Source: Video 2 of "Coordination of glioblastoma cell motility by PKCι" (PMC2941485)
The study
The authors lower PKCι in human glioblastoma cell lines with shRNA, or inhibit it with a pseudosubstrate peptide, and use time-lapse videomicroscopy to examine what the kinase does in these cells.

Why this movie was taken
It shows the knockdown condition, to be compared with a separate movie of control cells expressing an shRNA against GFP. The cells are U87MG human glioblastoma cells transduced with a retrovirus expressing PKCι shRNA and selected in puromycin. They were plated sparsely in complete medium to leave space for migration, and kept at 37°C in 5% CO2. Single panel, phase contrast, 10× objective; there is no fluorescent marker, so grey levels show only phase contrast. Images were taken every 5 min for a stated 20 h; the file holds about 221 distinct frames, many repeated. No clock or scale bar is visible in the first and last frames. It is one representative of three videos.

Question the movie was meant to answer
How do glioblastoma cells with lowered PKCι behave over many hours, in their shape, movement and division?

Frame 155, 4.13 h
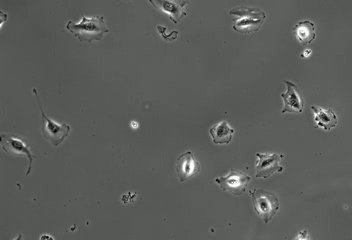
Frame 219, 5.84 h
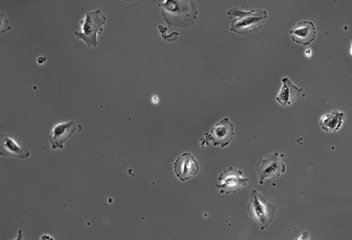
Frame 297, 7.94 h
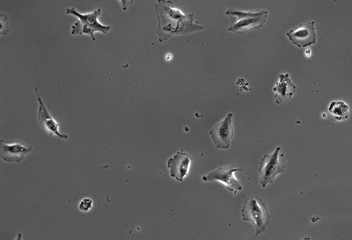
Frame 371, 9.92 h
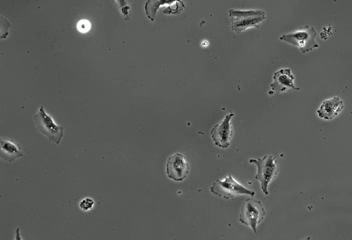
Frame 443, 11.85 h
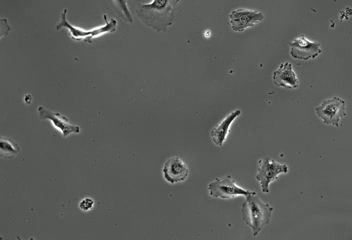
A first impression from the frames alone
The cell sends its arm back to the spot where it left a process remnant. Seen: the long process disappears between 5.28 and 5.55 h and leaves a thin dark remnant still visible at 6.3-6.8 h. A new arm reaches almost the same spot at 7.4-7.9 h, retracts by 8.6 h, and a further arm returns very close to it near 9.7 h. A nearby immobile clump shows little stage drift during the later returns. Established: cells can leave matrix, adhesion material and retraction fibres that guide later contact. Inference: the remnant may act as a short-lived local memory, biasing where a cell with unstable axes protrudes. Later arms toward the same side end elsewhere, so the pull may fade.

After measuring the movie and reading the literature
Cell rejoins and pulls back its stranded tip
In one brain-tumour cell, the tip of a long arm stayed stuck to the dish with no visible link to the cell for about two hours, until the cell grew an arm along the old line, met the tip and drew it in; whether the link had really broken is unknown.

What cannot be tested comes first: this is one event in one cell, and phase contrast cannot show whether the thread truly broke.

The event itself is plain. A glioblastoma cell shifts away from a long arm whose tip stays stuck to the dish. The thread between them fades. It is weakly measurable until about frame 217 and not distinguishable from noise in frames 219-265, over the near part of the gap that the test covers. The tip moves by no more than about a pixel in a stable field. Before contact the tip lengthens into a beaded rod pointing along the old line. An arm then climbs that line, meets the rod at frames 281-285, takes it as its own end, and both shorten together at frames 309-319. So the cell does more than revisit a place: it takes up a stranded piece of itself.

The second return is weaker. Nothing visible remained at the spot, and a partly shortened arm simply re-extended. The direction was already favoured before the remnant existed, in 46 of 53 frames, and later reach to the site was at chance, 13 of 63 frames against 0.20 rotated. This speaks against a lasting memory and for a stable cell axis in that part.

I favour re-use of an adherent retraction fibre or its track, at about 55%. Gradual fading and the meeting on the old line support it. Against it, the remnant's darkness did not rise before contact, so there is no sign of material arriving through an unseen thread; it may have re-spread by itself. Complete severing and rejoining therefore stays open.

The controls do not settle the role of PKC-iota. Of three control processes followed, none completes a clear rejoining. One nearly relinks in the last frame, but its stub may belong to a neighbouring cell; one tip moves about 23 px toward its cell and could be debris; one thins and stays. The inhibitor movie was only sampled.

The paper's text, as read and searched, does not mention the event. Figures 1-3 were viewed; Fig 2 has an unexplained beaded strand beside a depleted cell. Figs 4-8 and supplement S1 were not opened. The nearest opened paper describes retraction fibres as a physical memory that guides daughter cells. What is left as new is small: a single non-dividing tumour cell recovering a seemingly detached tip after about two hours. A membrane label with bleaching, or laser cutting of the thread, would decide it.

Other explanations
(a) Stable cell axis or chance meeting, about 25%. The longest arm lay within about 36 degrees of this direction in 46 of 53 distinct frames before detachment (chance about 23%), 10 of 23 while detached, 22 of 63 afterwards. The bias existed before the remnant, and can explain the direction and most of the second return; it does not explain remnant lengthening before contact. (b) Complete severing, then rejoining, with or without a guiding deposit (the reader's 'memory'), about 20%. For: no measurable thread, darkness not rising. Against a lasting memory: the second return came with no visible remnant, and reach to the site afterwards was at chance (13 of 63 frames, 0.21, against 0.20 rotated). Reach in f283-311 (8 of 8 against 0.20) and f313-371 (12 of 16 against 0.24) comes from windows picked for the event, so it is not a significance test. Removal of the remnant was not tested. (c) Drift, splice or floating debris: not supported. (d) An effect of PKC-iota knockdown: untested, because 1 event against 0 clear control events cannot decide either way.

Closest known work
Nearest: PMC7614879 (opened). It states that retraction fibres persist as a physical memory and guide daughter cells respreading, and that oncogenic Ras breaks them. Same: adherent fibres guide re-extension to former contact points. Differs: after division, whole cell outline; here one process of a cell not in division, with no visible link for about two hours. PMC8257581 (opened): cells deposit footprints with fibronectin and laminin and are attracted back. Same: return to visited ground; differs: whole-cell paths on printed tracks, no remnant. PMC11473597 (opened): migrasomes stay attached for hours, or detach and are engulfed by other cells; the passages read do not describe reclaiming by the parent. PMC7255867 (search listing only, a check, not opened): cut worm axons reconnect to their own distal part. Left as new: one example of a non-dividing tumour cell taking back a seemingly detached tip.

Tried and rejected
Drift and floating debris (not supported; a first clump measurement failed through a wrong window). First thread test was misaligned and missed a thread visible by eye; redone over angles with that thread as positive control, near part of the gap only. Rotation control: prior axis bias, chance-level reach later, frames not independent, no significance claimed. Control gap measurement took the best of many lines (-0.53 to -0.75 in f687-735), mostly away from the old thread, so it cannot show whether a thread remained. The automatic search gave 27, 55 and 100 candidates in the three movies; most were not classified by eye, so no rate of remnants or returns is given. My first draft called the control movie decisive against a knockdown effect; withdrawn, because the control look-alike is incomplete and may involve a second cell.

